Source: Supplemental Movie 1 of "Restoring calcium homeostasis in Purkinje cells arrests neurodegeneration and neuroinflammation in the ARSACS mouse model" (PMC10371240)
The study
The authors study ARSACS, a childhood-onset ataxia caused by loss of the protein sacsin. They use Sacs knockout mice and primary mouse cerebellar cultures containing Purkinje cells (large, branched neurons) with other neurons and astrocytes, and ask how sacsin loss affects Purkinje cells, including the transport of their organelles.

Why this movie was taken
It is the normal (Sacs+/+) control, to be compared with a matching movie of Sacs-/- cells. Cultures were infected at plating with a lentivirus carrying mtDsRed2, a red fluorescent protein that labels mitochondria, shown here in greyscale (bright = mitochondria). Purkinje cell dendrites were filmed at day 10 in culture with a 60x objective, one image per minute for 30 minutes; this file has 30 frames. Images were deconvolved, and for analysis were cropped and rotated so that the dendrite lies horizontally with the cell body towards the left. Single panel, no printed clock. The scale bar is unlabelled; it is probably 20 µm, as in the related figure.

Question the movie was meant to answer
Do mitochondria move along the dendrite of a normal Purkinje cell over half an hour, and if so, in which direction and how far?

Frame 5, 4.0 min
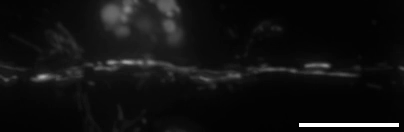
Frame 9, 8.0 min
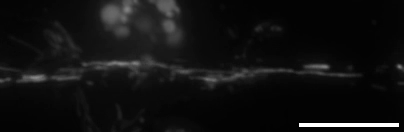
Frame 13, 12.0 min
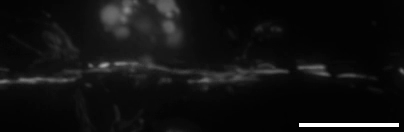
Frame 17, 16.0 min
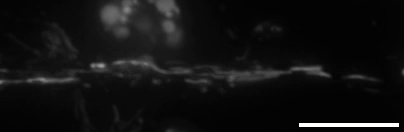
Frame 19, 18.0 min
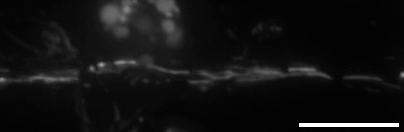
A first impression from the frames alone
One mitochondrion shortens and re-extends repeatedly, recovering within about a minute. Seen: the bright distal mitochondrion shortens from about 6 µm at 19 min to about 3 µm at 20 min, brightens, and is back near 6 µm at 21 min. At 10 min its signal is bunched at the somaward end with a dim distal tail, and it is even and long again at 11 min. A milder shortening and brightening appears at 3 min. Inference: the organelle may contract, fold or tilt reversibly, and the repeat in the same organelle makes a single focus accident less likely. Known: mitochondria can constrict or change shape transiently with calcium entry or depolarisation, and opposing motors can compress them. A reversible collapse to half length without division is not explained by the background.

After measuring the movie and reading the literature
A mitochondrion briefly looks half as long
In one normal mouse Purkinje cell dendrite, one mitochondrion looks half as long and much brighter in a single image and normal a minute later; it may have folded, bunched or contracted, as described in other cells, but the movie cannot rule out that it tilted or overlapped a neighbour.

The deciding tests cannot be run here: the original z-stacks, faster imaging and any calcium, potential or redox reporter are missing. What follows is one organelle in one normal cell.

A bright mitochondrion near the far end of the dendrite does what the reader saw. In frame 21 it is half as long as in frames 20 and 22 (14 px against 29 and 28) and 1.6-1.8 times brighter at its peak. In frame 11 it is about 30% shorter, bunched toward the soma with a dim tail, and even again in frame 12. These are the two largest one-minute brightness spikes in this movie. The frame 4 event is weak and not counted.

The sizes need correcting. The paper's kymograph of this dendrite carries an equivalent bar labelled 10 µm, so the organelle is about 2.8 µm long, not 6, and appears to shorten to 1.4 µm.

Background objects stay sharp and in place, no frame is repeated and the organelle is not saturated. Yet frame 21 is not wholly local: signal just distal to the organelle rises by about a third for that frame, and the organelle's axis shifts by two pixels. Total signal is roughly kept, but scatters too much to prove it.

The mechanism is open. At half length, simulated contraction predicts a 1.7-1.8-fold peak, folding 1.7-1.9, two overlapping halves 1.6 and depth tilt 1.3-1.7; the data fit all four. Tilt matters because the paper's kymographs used maximum projections, and at the corrected size it needs only about 2.4 µm of depth. The width did not grow, which gives swelling no support. I put a true shape change in at least one event at 55%.

In frame 11 the trailing tip moved somaward more than the leading tip, as published for mitochondria during retrograde runs (PMC6013701). Frame 21 does not fit this, so the match is one of two events. Repeated shortening and re-elongation of neuronal mitochondria, tied to redox signals, is also published (PMC4802380). The claim that a reversible collapse is unexplained is therefore too strong.

None of three isolated mitochondria in the Sacs-/- movie dipped below 0.85, though that movie has larger brightness spikes elsewhere that I did not follow. It says nothing about sacsin. I found no mention of these events in the source paper. Real observation, known class, undecided mechanism.

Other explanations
1. Tilt in depth, 22%. For: the kymographs came from maximum projections, so the movie probably did too; a 60° tilt gives about half length, peak x1.29-1.70 and 71-88% of the signal, and the measured fit sum of 78-104% overlaps this. Needs about 2.4 µm of depth. Against: needs the poorer axial resolutions tested; does not simply give event B's dim flat tail. Not excluded.

2. Two short mitochondria sliding over each other, or a distal part briefly splitting off, 18%. For: two humps in frames 1-4; predicted peak x1.57 against 1.59-1.79; sliding and overlap are common in this chain; extra signal appears distally in frame 21. Against: one even rod without a seam in frames 12-20 and 22; loss of a part would not brighten the rest.

3. A second organelle overlapping only in those frames, 4%. For: the row shifts 2 px toward the neighbour below in frame 21. Against: it would not remove the distal half.

4. Global focus, drift, repeated frame or saturation, 1%. Against: checks. The distal brightening in frame 21 is the only hint for it.

5. Calcium, depolarisation or redox signal: a possible cause of a shape change, not a competing shape; no evidence either way with mtDsRed2.

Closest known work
PMC4802380 (passages opened), Breckwoldt 2016, nearest: single neuronal mitochondria shorten and re-elongate once or repeatedly with redox changes; shorter ones round up; redox returns to baseline within about 200 s. Same: reversible, repeated, single organelle, neuron. Differs: axons and neuromuscular junctions of adult mice in explant, 1 Hz, redox/pH sensors.

PMC6013701 (opened), De Rossi 2018: rod-like mitochondria retract in about 80% of retrograde runs, typically by 13%, one example about 30% with recovery; rear tip about 30% faster. Same: event B. Differs: frog melanophores with actin removed; event C is larger and from both ends.

PMC10008531 (passages): cytoskeleton and mitochondrial shape; background. PMC9626967 (passages): review, nothing closer found. PMC3359327 (listing only): paired fusion and fission in cell lines.

Left as new: only the place (a cultured Purkinje dendrite) and a 50% dip from both ends, seen once. My searches did not return this in Purkinje dendrites.

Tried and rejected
Global focus loss or stage jump, repeated frames and saturation: rejected. Total signal as a test of tilt: undecided, since a projected tilted rod keeps 71-95% of it and the measurement scatters as widely. Width as a test of contraction: no growth seen, and the test was not validated at the corrected scale. First simulation used the wrong scale. A threshold tracker leaked into background and was replaced. Event A not counted. Lengths after frame 26 discarded: the organelle merges with or abuts a neighbour. My earlier statement that all neighbours keep their shape was too strong and is withdrawn.

